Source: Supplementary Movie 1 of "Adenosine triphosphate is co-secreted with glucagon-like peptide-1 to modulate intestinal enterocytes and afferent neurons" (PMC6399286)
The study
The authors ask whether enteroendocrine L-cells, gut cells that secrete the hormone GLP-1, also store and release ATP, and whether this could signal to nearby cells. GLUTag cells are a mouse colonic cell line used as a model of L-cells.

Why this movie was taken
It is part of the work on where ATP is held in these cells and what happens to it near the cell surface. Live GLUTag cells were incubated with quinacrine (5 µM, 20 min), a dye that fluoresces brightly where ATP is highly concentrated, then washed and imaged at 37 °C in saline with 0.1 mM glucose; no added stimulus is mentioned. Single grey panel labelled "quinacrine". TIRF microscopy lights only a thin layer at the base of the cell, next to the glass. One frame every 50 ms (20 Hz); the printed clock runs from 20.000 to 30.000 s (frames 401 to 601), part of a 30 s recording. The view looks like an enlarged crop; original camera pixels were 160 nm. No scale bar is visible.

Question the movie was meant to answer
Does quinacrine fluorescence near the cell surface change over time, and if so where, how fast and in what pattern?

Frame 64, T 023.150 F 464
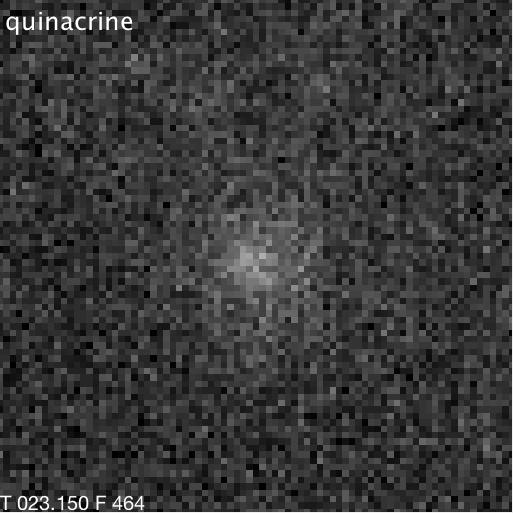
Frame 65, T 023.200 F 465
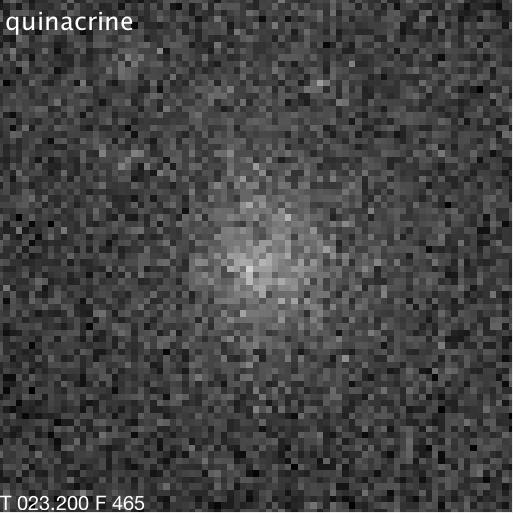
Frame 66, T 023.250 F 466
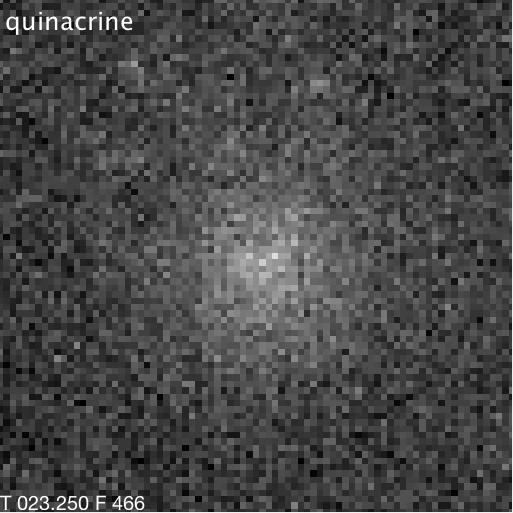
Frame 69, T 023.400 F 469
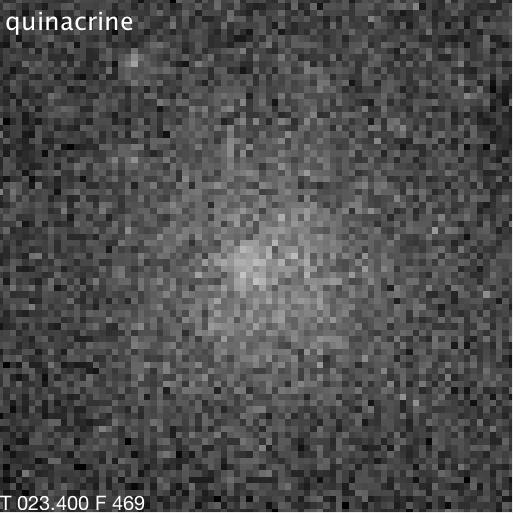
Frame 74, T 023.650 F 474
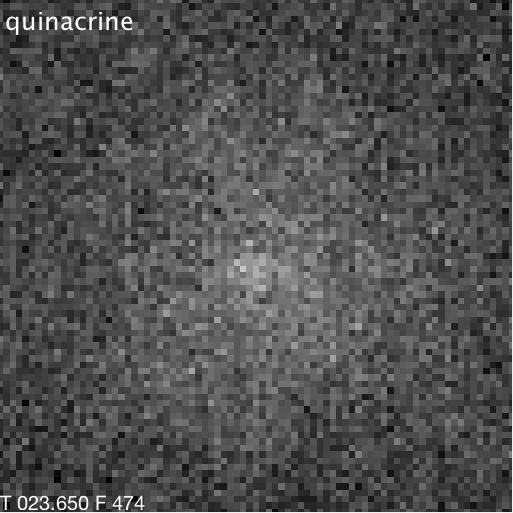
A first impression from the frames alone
A resting store discharges without added stimulus, and its compact core stays bright for about 600 ms while the cloud grows. Frames: a faint store held in place for over 3 s rises slightly at 23.1 s. At 23.15 s it has a halo about 3 µm wide. The cloud then widens to about 8 µm by 23.65 s, yet a core about 1 µm wide remains at the same site until about 23.7 s, and total signal rises for 300-450 ms. Knowledge: an instantaneous burst of a freely diffusing small molecule should flatten within about one 50 ms frame. Inference: the source is metered, by a restricted fusion pore, slow unbinding of dye from ATP or other contents, or a leaking organelle. If this is exocytosis, ATP may leave an L-cell model in a sustained puff rather than a spike, even at 0.1 mM glucose.

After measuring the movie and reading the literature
Dye store empties over half a second
In the one event filmed, a dye-filled store in a gut hormone cell line emptied without an added trigger: its centre brightened for about half a second and then faded to a dark hole, while a slow cloud spread and left a haze for six seconds; whether the dye went out of the cell or leaked inside it was not tested.

This is one event in one movie, without a fusion, lysosome or ATP reporter, so the route the dye took is untested.

A GLUTag cell sits with no added stimulus and one quinacrine-stained store stays put for three seconds (30-33 grey levels, placebo 0±2). At frame 64 a cloud 3.3 µm wide surrounds it; by 23.65 s it is about 7 µm wide, and its summed signal grows for about 0.4 s. The core is real: with local background removed it doubles to 63 (placebo 0±6), exceeds rest for about 0.55-0.6 s and fades by about 1 s. Four ways of measuring it agree. The observation is confirmed, except that the rise at frame 63 is weak.

Does this require a metered source? No. The cloud is too slow for a small molecule free in water: the best fits give 7-14 µm²/s and 400 fits poorly. With binding allowed, an instantaneous discharge that brightens with time fits the cloud about as well as continuing supply (35,767 against 35,900), and a 3D supply model fits equally (35,758). The cloud cannot decide. The core shows that bright dye stayed at the site; it does not show how fast ATP left.

Two results bear on the dye's fate. The store stays about 70% down, a dark hole. The field stays 4-10 levels brighter in all 25 tiles to the end, which dye lost to the bath should not do. Against this, rebinding outside the membrane could do the same; no off-cell area is in view, and a pixel-noise test could not separate dye from a camera offset.

The paper plots this event in Fig. 1f-g and calls it suggestive of fusion, with dequenching or approach to the glass explaining the brightening. Its trace returns to the 'initial signal'. In the movie a circle of 4-pixel radius does return (69.4 to 69.7), but only because the lost store and the haze cancel: radius 2 falls from 79.3 to 71.9 and radius 8 rises from 59.3 to 65.8.

Nematode granules flash with the same core and cloud under blue light (PMC12610399), and acridine orange leaks from lysosomes under blue light (PMC10459729). The authors could not exclude lysosomal staining. Yet restricted-pore exocytosis can also be slow (PMC439782), and bulk ATP release follows GLP-1 stimuli. I lean to leak or lysis (about 50%) over exocytosis with rebinding (about 40%). A fusion reporter with a lysosomal marker, at varied laser power, would decide.

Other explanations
1. Exocytosis with dye rebinding outside the cell, possibly through a restricted pore (about 40%). For: fixed site in the TIRF layer; the cells release ATP; restricted lysosomal pores can release for >0.75 s (PMC439782). Against: needs extra binding; no fusion reporter.
2. Metered supply, by either route. For: the core holds bright dye for about 0.6 s. Against its necessity: outside the store, an instantaneous discharge with rising brightness (35,767, D 6.9) or starting away from the glass (35,758, D 6.8) fits as well as an exponential supply (35,900, 0.27 s, D 14). This meets the reader's refutation test for the cloud. It does not exclude metering: a 3D finite supply fits equally (35,758), no model reaches the noise floor (33,022), and the instantaneous fits need a brightness ramp at its bound or an implausible depth.
3. A store moving nearer the glass (about 3%): cannot produce the cloud and hole together.
4. Instrument artefact as the cause of the event (<2%): frame-mean SD before is 2.4 levels, placebo sites flat. For the haze alone, an offset is not fully excluded.

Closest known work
Nearest: PMC12610399 (opened at passages): nematode gut granules under blue light brighten, form a diffusing cloud and dissipate; core and cloud are measured separately; granule breakdown is favoured. Same: time course and form. Differs: autofluorescence in worms, no added dye. Left as new: the same core-and-cloud form for 1 quinacrine flash in an L-cell model, with the hole, the haze and the mask cancellation.
PMC10459729 (opened at passages): acridine orange under blue light makes lysosomes leak, raising green signal. Differs: other dye, tens of seconds.
PMC439782 (opened at passages): lysosomal exocytosis in fibroblasts with restricted pores, partial and slow release. Differs: ionophore or agonist trigger, dextran, membrane marker.
PMC3776935 (opened): spontaneous or ionomycin-evoked loss of quinacrine or MANT-ATP vesicles in MDCK cells. Differs: 1 Hz sampling, abrupt disappearance.
PMC4750035 (listed only): quinacrine/ATP stores in cochlear cells are lysosomes.
PMC8471187 (opened at passages): review citing Jaiswal 2007 on fusion versus lysis, which I could not open.

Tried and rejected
The fitted depth (3.85 µm, or 2.98 µm with supply) was not taken literally: so deep a store would not show in TIRF. Constant-brightness instantaneous release fits badly (42,310). D = 400 was rejected; D = 100 with sustained supply (36,509) is only weaker, and needs drift at its bound. The first full-resolution fit used too few optimiser steps. Raw field totals were not used for timing because single-frame offsets move them. The frame-63 rise was not relied on. The variance test of haze against camera offset gave no information: 246-249 before, 250 during the bright cloud, 248 after. No searches remained for more fusion-versus-lysis papers.

